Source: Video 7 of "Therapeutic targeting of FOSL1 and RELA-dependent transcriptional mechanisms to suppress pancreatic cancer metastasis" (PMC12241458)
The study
The authors ask how an inflammatory signal (TNFα, which acts through NF-κB) and a growth factor signal (EGF, which acts through MAPK), alone or together, affect gene expression and movement of human pancreatic ductal adenocarcinoma cells in culture.

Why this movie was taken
It is one of a set from a single-cell migration tracking assay. Here L3.6pl cells received TNFα alone; companion movies show vehicle, EGF and both together. Single panel, dark background. Bright spots are the cell signal; the text available does not name the label (a nuclear one is likely). Coloured outlines and lines appear to be the detected objects and their trajectories from automated tracking software; colours seem only to tell tracks apart. The assay is described, for AsPC-1 cells, as one image every 15 min over 48 h at ×10; this file has 97 frames, so its interval and duration are uncertain. No clock or scale bar is visible in the first and last frames.

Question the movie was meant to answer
How do individual L3.6pl cells move over time when treated with TNFα alone, compared with the other conditions?

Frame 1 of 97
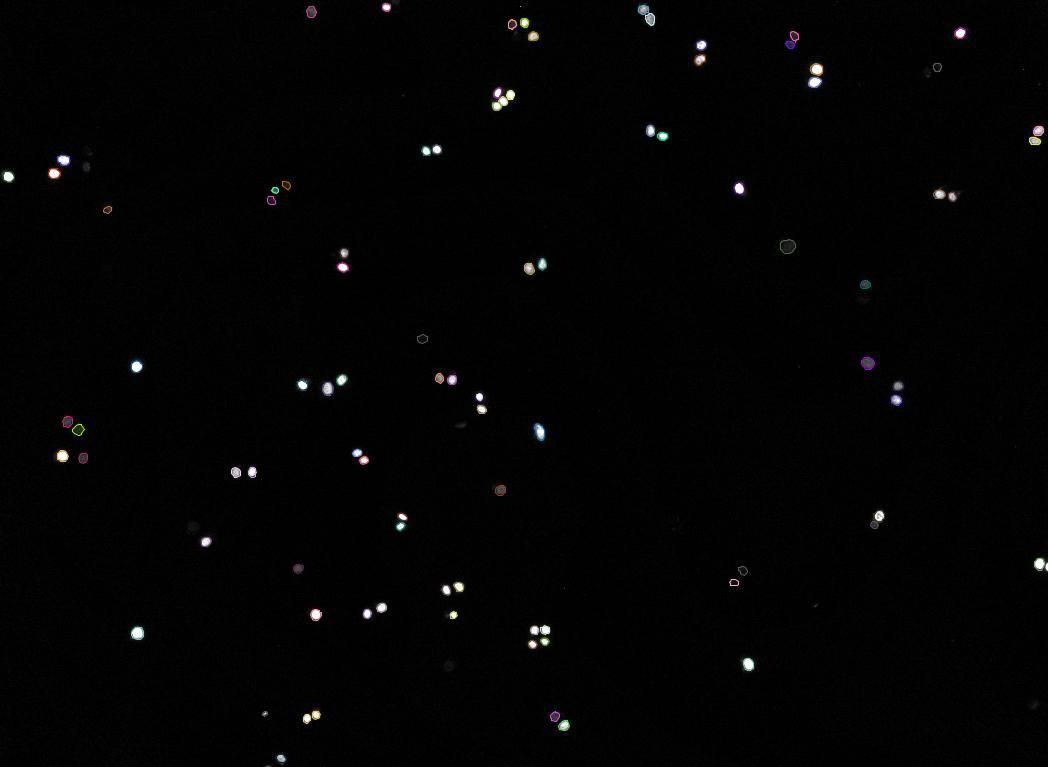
L3.6pl cells are a metastatic line of human pancreatic cancer cells, here plated sparsely so that each can be followed as it moves. Their rounded, compact signals are probably nuclei, so the movie reports where each cell body goes but not the lamellipodia, adhesions or cell-cell junctions that move it. In general, a cell crawls by pushing actin-rich protrusions forward, gripping the substrate and contracting its rear, while junctions with neighbours can hold it back.

TNFα acts on this machinery mostly indirectly. From other work, its receptor activates IKK, IκB is degraded and NF-κB enters the nucleus, switching on genes for cytokines, survival and matrix remodelling. EGF signals through MAPK and can stimulate protrusion more directly. TNFα alone therefore tests whether the inflammatory arm is enough to mobilise these cells.

At the start, many cells sit in close pairs, with some threes and fours and some singles. This fits sister cells that stayed together after recent divisions, though cells that settled together would look the same. Brightness varies widely between cells, probably from unequal labelling, and several outlined cells are barely visible. No trajectories have built up yet, so speed, persistence and any TNFα response cannot be judged from this frame.

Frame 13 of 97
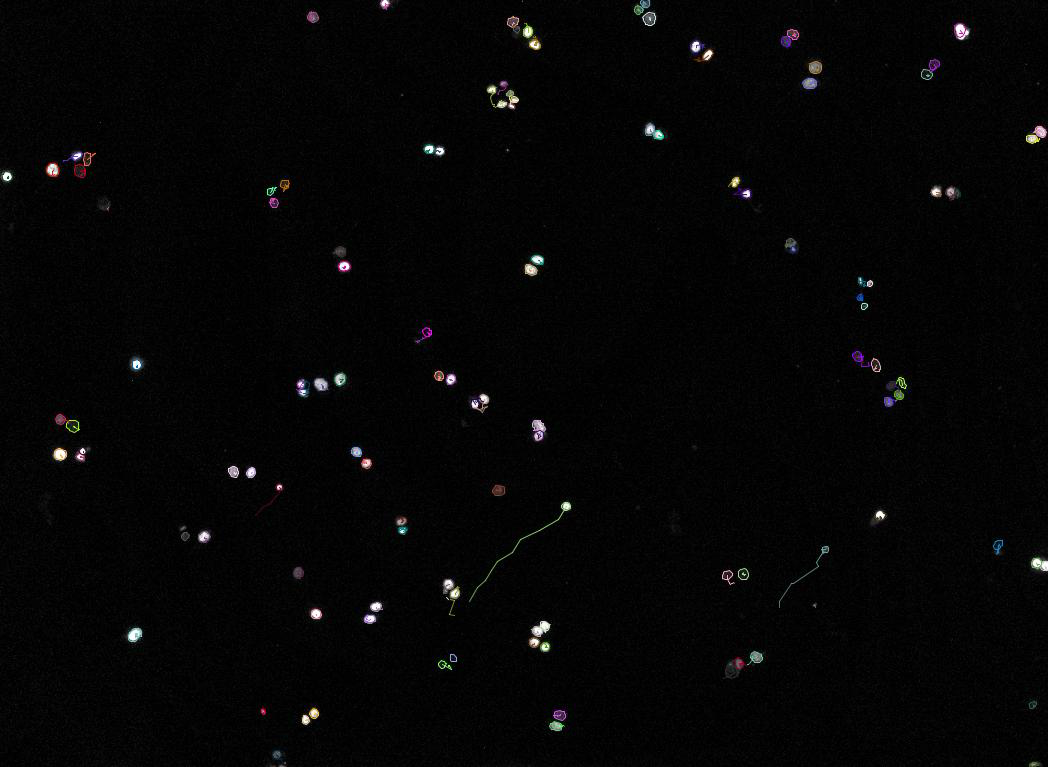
The L3.6pl cells are dividing more conspicuously than they are migrating. The elongated signal near the centre resolves into two early, then several single cells become close pairs, and a faint pair on the far side becomes four. Some large, dim signals give way to small, compact ones, as expected if a nuclear marker concentrates with condensing chromatin. This strengthens the earlier reading that many starting pairs are sisters. TNFα has clearly not stopped proliferation, though only vehicle could show whether it changes the rate.

Most cells stay near their starting place and keep their neighbours, with sisters shifting or rotating around each other, so adhesion probably limits dispersal. Three objects travel farther, all in roughly the same direction. Two of them, smaller than a typical nucleus-like signal, stop by about frame 10; the third, which starts beside a pair below centre, keeps going. Independently crawling cells would be expected to head in varied directions, so loosely attached cells or fragments carried by fluid are a serious alternative. These long tracks are weak evidence for TNFα-driven migration.

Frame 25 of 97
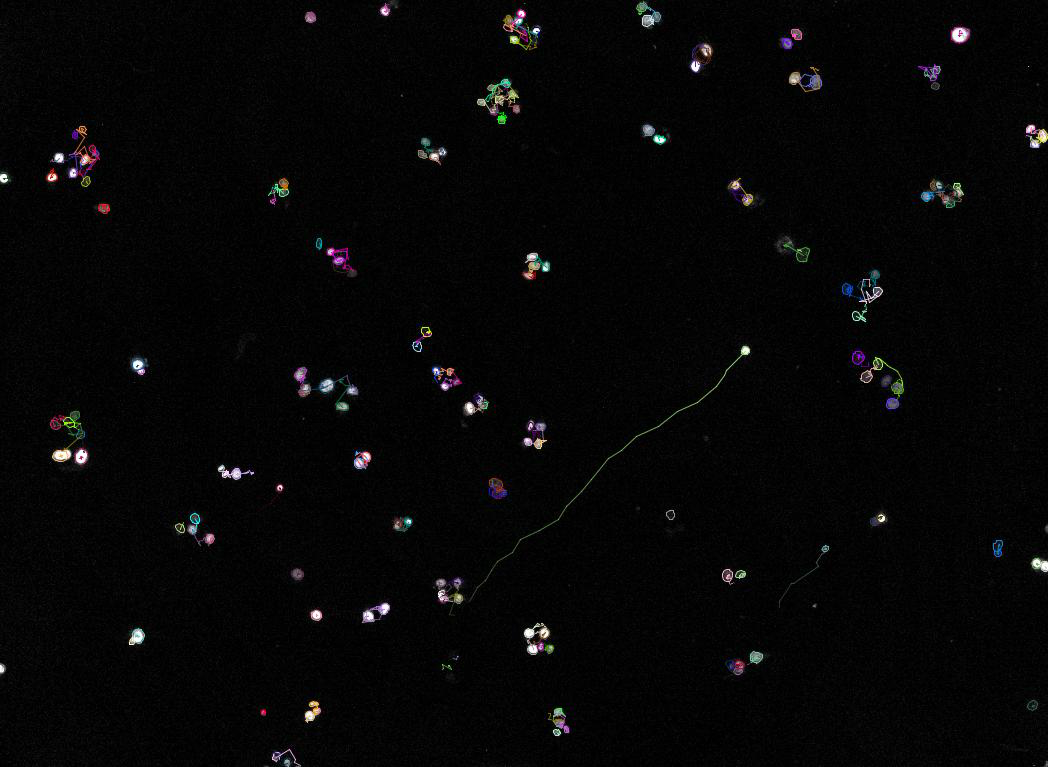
The L3.6pl cells keep dividing, so many pairs have become small colonies under TNFα. The dim single near the centre splits early and its daughters then enlarge, fitting decondensation of a probably nuclear label. Several neighbouring pairs become fours, in some cases with both partners dividing close together, as sisters born together often do. That supports shared ancestry. So many divisions in 12 frames would be surprising at 15 min spacing, so this file's interval may be longer.

Most new daughters stay beside their relatives, and their short, tangled paths mix division recoil, mutual rearrangement and track linking with true crawling. Retained cell-cell adhesion probably keeps colonies together. A few bright singles neither divide nor travel.

One lone cell-sized object advances at a nearly steady pace on an almost straight course, while the other two former travellers stay put. Its persistence makes a stably polarised migrating cell more plausible, but its compact, rounded signal still allows slow drift.

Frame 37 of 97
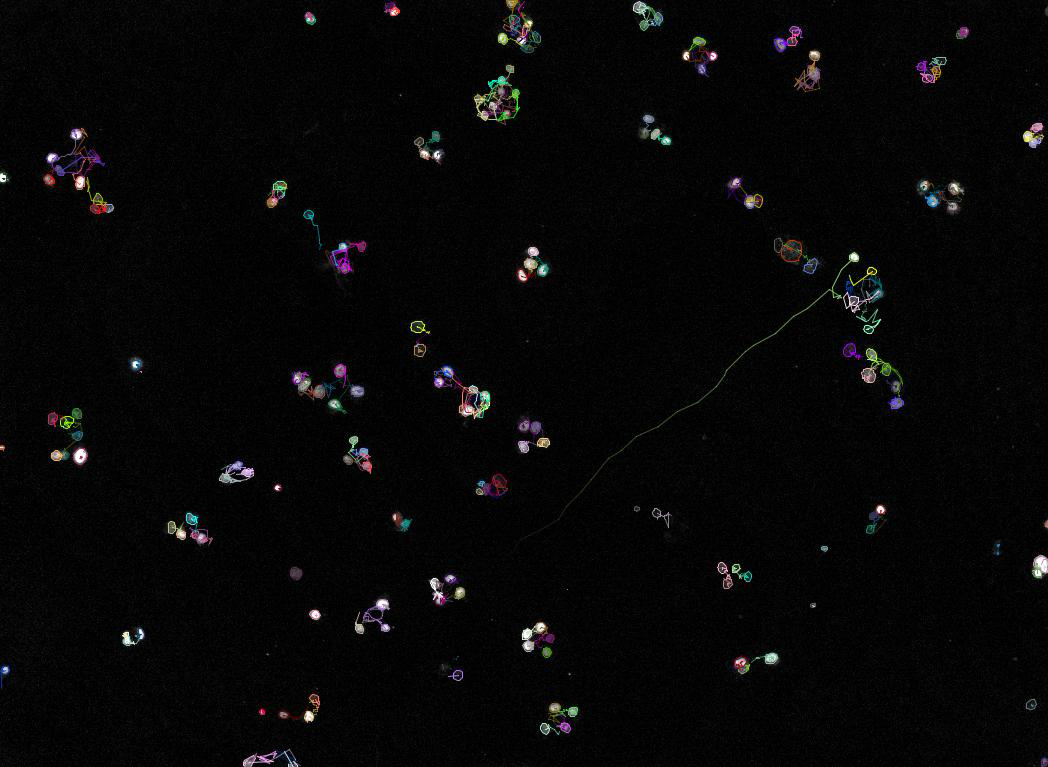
The L3.6pl cells continue to build colonies under TNFα, while their first close encounters show how neighbours shape movement. The persistent traveller reaches a colony's edge, almost stops for several frames, then turns and continues along its flank at roughly its earlier pace. A crawling cell could do this by losing its leading protrusion on contact and repolarising, as in contact inhibition of locomotion. A rounded, weakly attached cell deflected by the colony would look similar, so contact does not settle how it moves.

Several pairs become threes or fours, and the bright elongated pair near the top separates into four compact signals. Most daughters remain with their relatives. Limited dispersal does occur: one cell steps away from its group and then settles, and between two adjacent colonies a cell appears to cross the gap, although a track swap in the crowd could mimic this. Such short excursions suggest the cells can move, but seldom sustain movement away from neighbours.

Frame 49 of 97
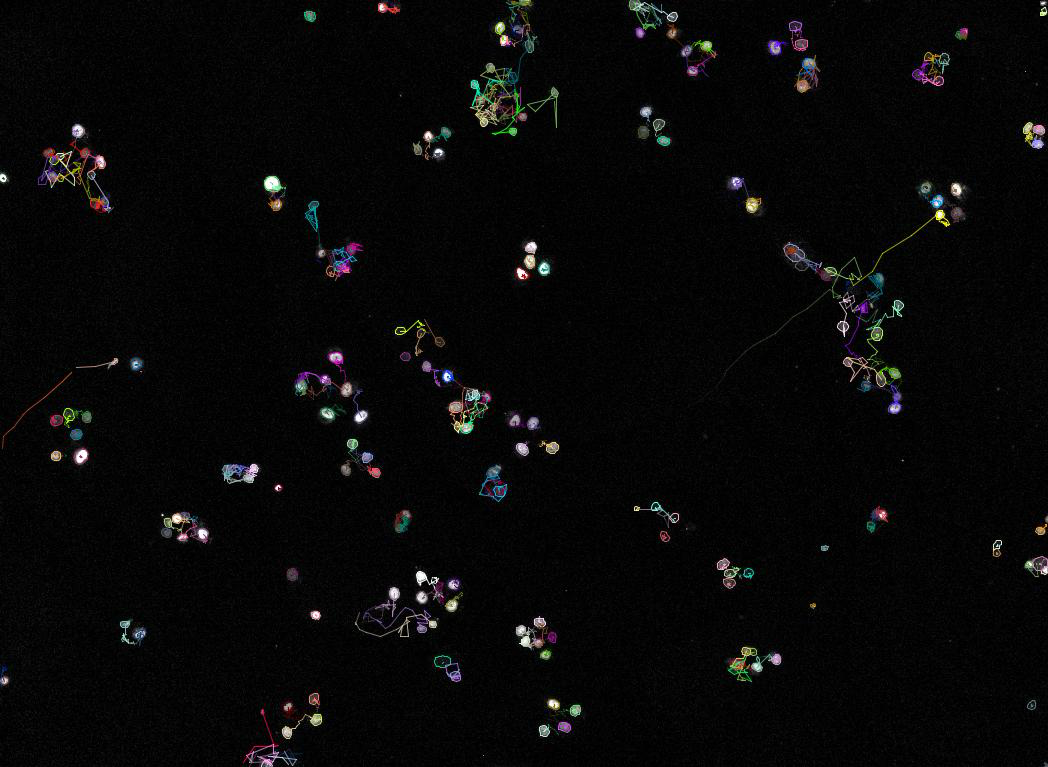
The persistent traveller has settled, while most L3.6pl cells keep growing as local colonies. It crosses the gap to a four-cell colony in about four to six frames, then stays beside it. Losing its motility on contact and attaching would explain this, as would a drifting cell being caught. The software gives it a new track after the earlier encounter, so one track's length understates its journey.

A second traveller enters from the opposite edge, follows a similar heading and nears a lone cell. Two objects sharing a direction strengthens the case for fluid transport, although a shared guidance cue is possible.

Clearer evidence of active movement comes from a small group below centre. Two recently separated, smaller cells, probably daughters, leave their bright neighbour: one sweeps beneath it over frames 37-42, and both work their way to the edge of the adjacent colony while the neighbour itself shifts little. Two neighbouring cells near the centre divide almost together, leaving four smaller nuclei-like signals. Growth and such local steps now bring colonies closer, and dense groups generate abrupt track jumps, so some apparent speed there is linking error.

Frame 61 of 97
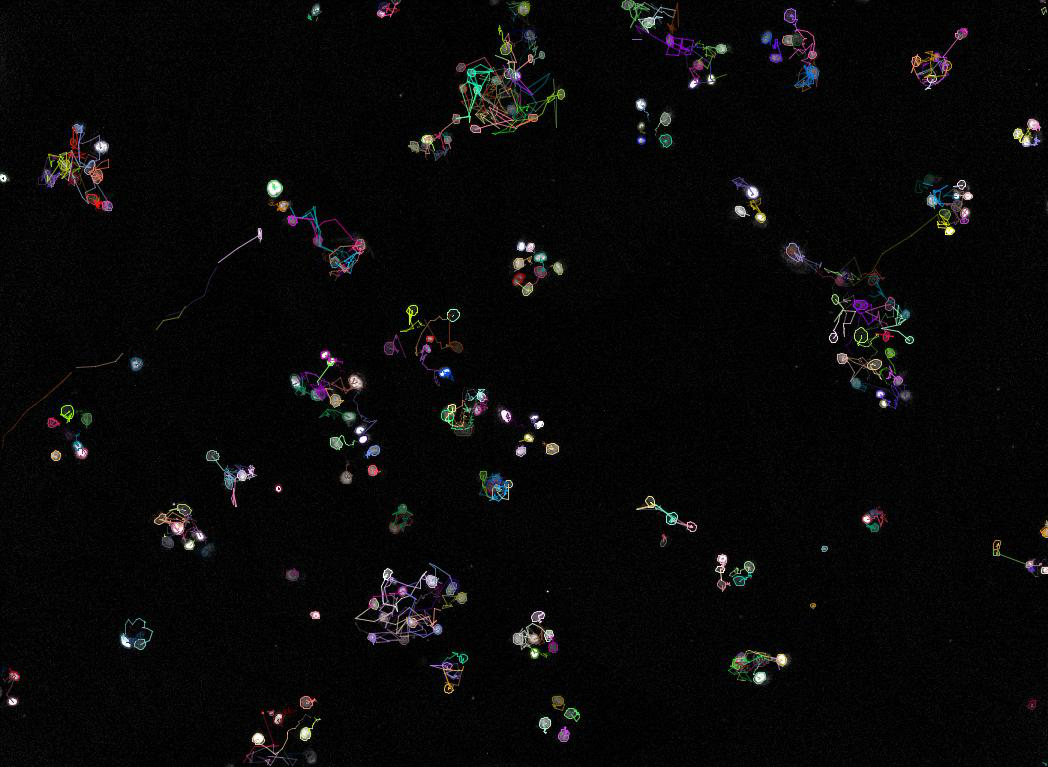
Proliferation still shapes this TNFα-treated L3.6pl population more than travel does. All four cells of the compact colony above centre divide, the first at frame 52, two more by frame 56 and the last at frame 61, leaving about eight smaller nuclei-like signals. Four divisions within about ten frames, after some thirty frames without one in this colony, probably reflect shared ancestry. Near the centre, other large bright signals persist until the last frames, then are replaced by two compact ones, as expected after mitosis.

The second traveller slows beside the lone cell but slips past and speeds up, while that cell stays put. Unlike the first traveller, it is not captured. A crawling cell could regain polarity this way, but its small, slender signal, uneven pace and repeated heading keep passive transport likely.

The group below centre and its neighbour now form one loose, broad colony, and the uppermost colonies have also drawn together, probably through growth and local crawling. Some long links are false: near the opposite edge, one joins a colony to a cell already sitting there.

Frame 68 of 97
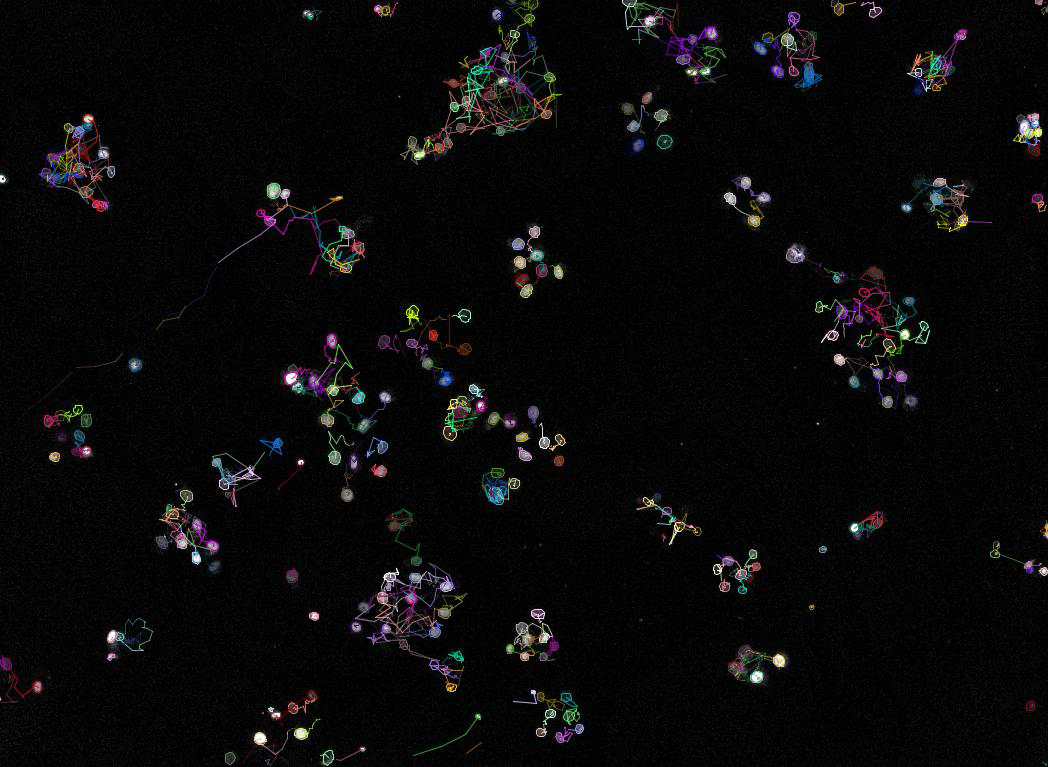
Several mobile objects now share one heading, so passive transport looks more likely than TNFα-driven crawling. The second traveller reaches the upper-left colony, and a similar slender object soon emerges beyond it under another track, probably the same one passing through. Another traveller enters from the bottom edge on nearly that course, and a small, bright single that had stayed put moves off the same way. This weakens the earlier case for a persistently polarised cell, though a common guidance cue remains possible.

One cell does depart differently: it leaves its partner below centre toward the large lower colony, then stops. Active crawling could explain this short excursion.

Proliferation continues. Bright, compact pairs near the centre dim, enlarge and spread while staying together, as expected when daughter chromatin decondenses and cells reattach. The four-cell group lower right of centre gains members. The large, dim signal beside the right-hand colony becomes smaller and brighter in the last frame, possibly condensing before division.

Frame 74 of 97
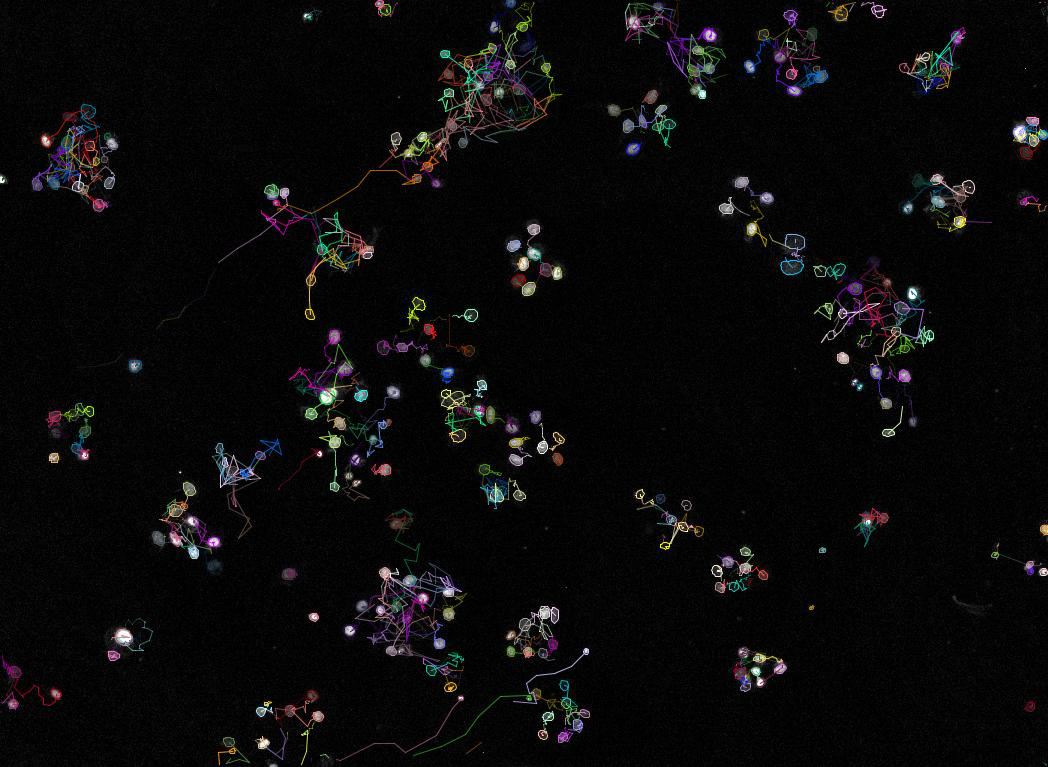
Two kinds of movement now separate more clearly. Below the upper-left colony, a cell leaves and moves away over frames 70-74, while a second cell advances a shorter way behind it on the colony side. They head well away from the travellers' shared course, so uniform flow explains them poorly. Active crawling is more likely, perhaps a leader loosening its junctions, although the nuclei-like signal cannot show protrusions.

The slender traveller, by contrast, speeds up around frame 71 and reaches the outlying arm of the uppermost colony. Several objects near the bottom edge hold nearly that heading. One reaches a colony as another emerges beyond it, so the tracker may have exchanged identities. Passive transport remains likely for these.

The condensing cell beside the right-hand colony becomes two large, dim signals by about frame 72, supporting the suspected mitosis with daughters decondensing. The small lower-right group also gains several compact members, so proliferation continues under TNFα.

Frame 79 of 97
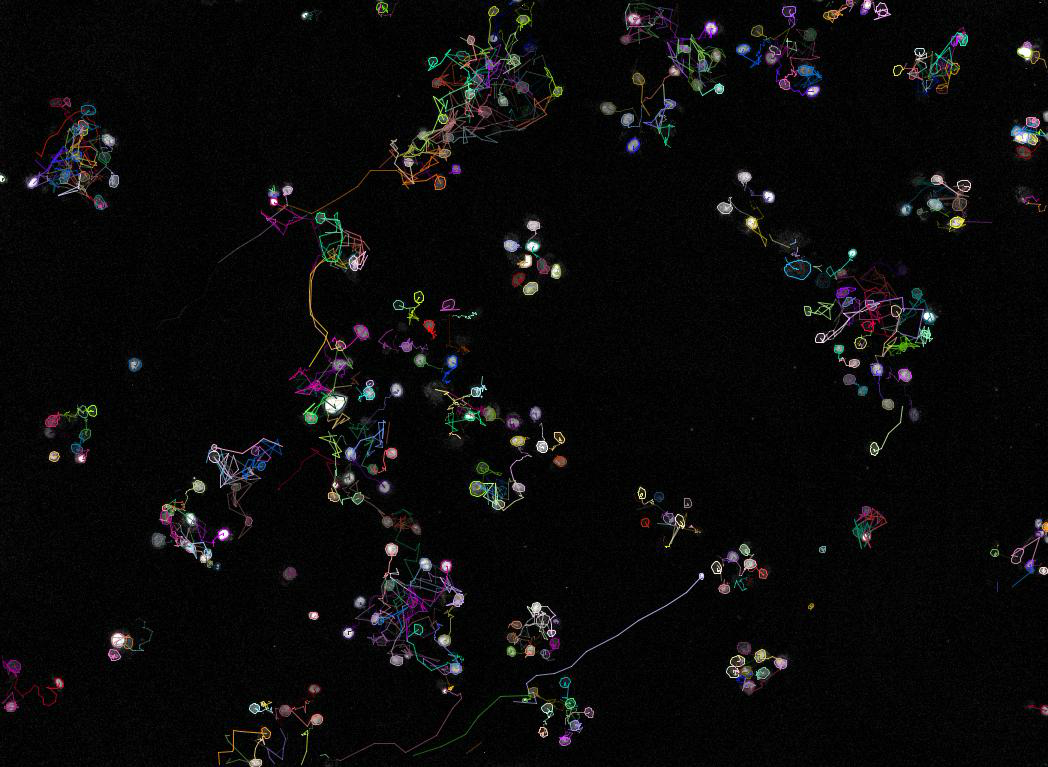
The two cells that left the upper-left colony now cross to the colony below, the clearest dispersal so far. The follower takes almost the same curved path and closes on the leader by frame 76, when both are at the recipient colony's edge. They then slow, and the software loses at least one of them in the crowd. Crawling in file, perhaps through residual adhesion or along a matrix trail, would explain this better than flow.

By contrast, the slender traveller from the bottom keeps a fairly steady, nearly straight course and reaches the small lower-right group, still consistent with passive transport.

A cell at the right-hand colony's lower margin moves slowly outward, and the large lower colony extends toward the one above it, so gaps also close through local movement. In the recipient colony, compact bright signals give way to one large, intense signal at frame 78; overlapping rounded cells, mitosis or death could each explain it.

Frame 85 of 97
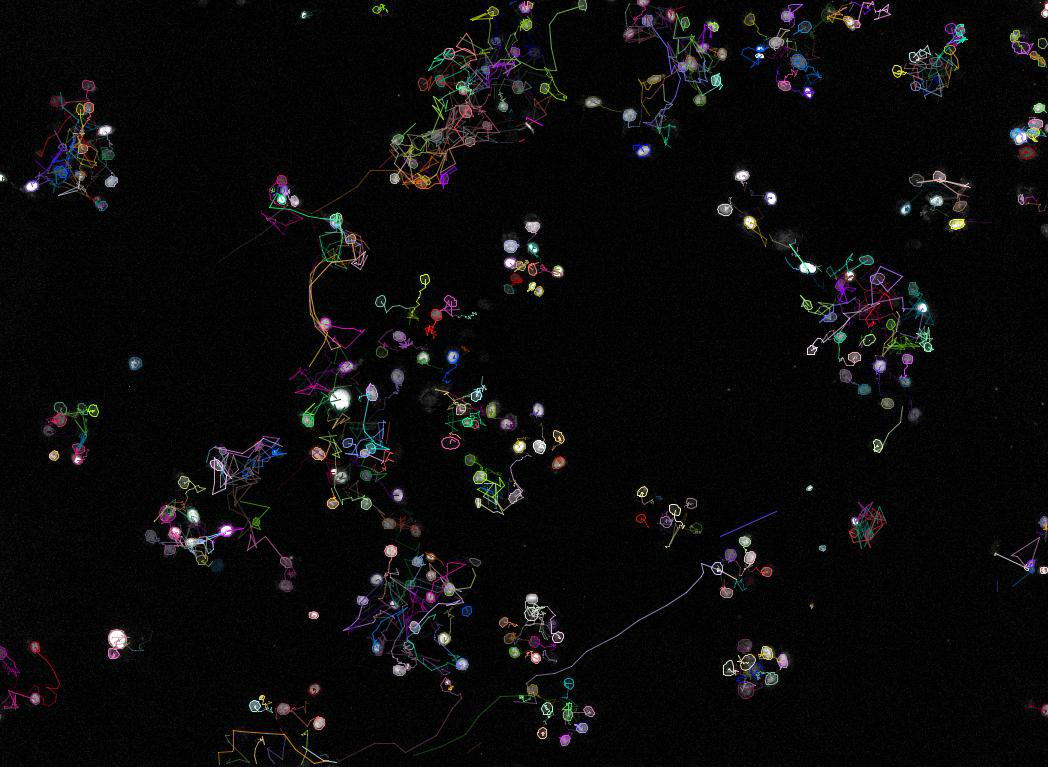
One cell reverses the crossing described last time. From the lower colony's edge, it climbs back along almost the same curve over frames 80-82 and reaches the upper-left colony by frame 83. Steady flow cannot explain travel both ways, so active crawling gains support; a matrix trail or residual adhesion may guide it. It covers about two nuclear widths per frame, faster than the outward trip, so recoil of a stretched cell or tether is also possible. The earlier crossing was therefore at least partly an excursion, not lasting dispersal.

The large, intense signal in the lower colony persists and shifts down, then back up, without visibly splitting. A rounded, loosely held cell, delayed mitosis, death or a clump now fits better than ordinary division.

The slender traveller pauses beside the lower-right group until about frame 81, then probably passes it under a new track and continues on nearly its old heading, consistent with drift.

Beside the right-hand colony, a small, compact bright body reaches one of the two large, dim daughters at frame 84, and a single elongated bright signal replaces them at frame 85. That is only about 13 frames after those daughters formed, early for another mitosis, so a rounded or dying cell, or two bodies sticking together, is more likely. Below the left-hand colonies, a dim cell-sized body leaves the lower-left colony's edge and arrives beside the lone dim cell, a short crossing rather than a division.

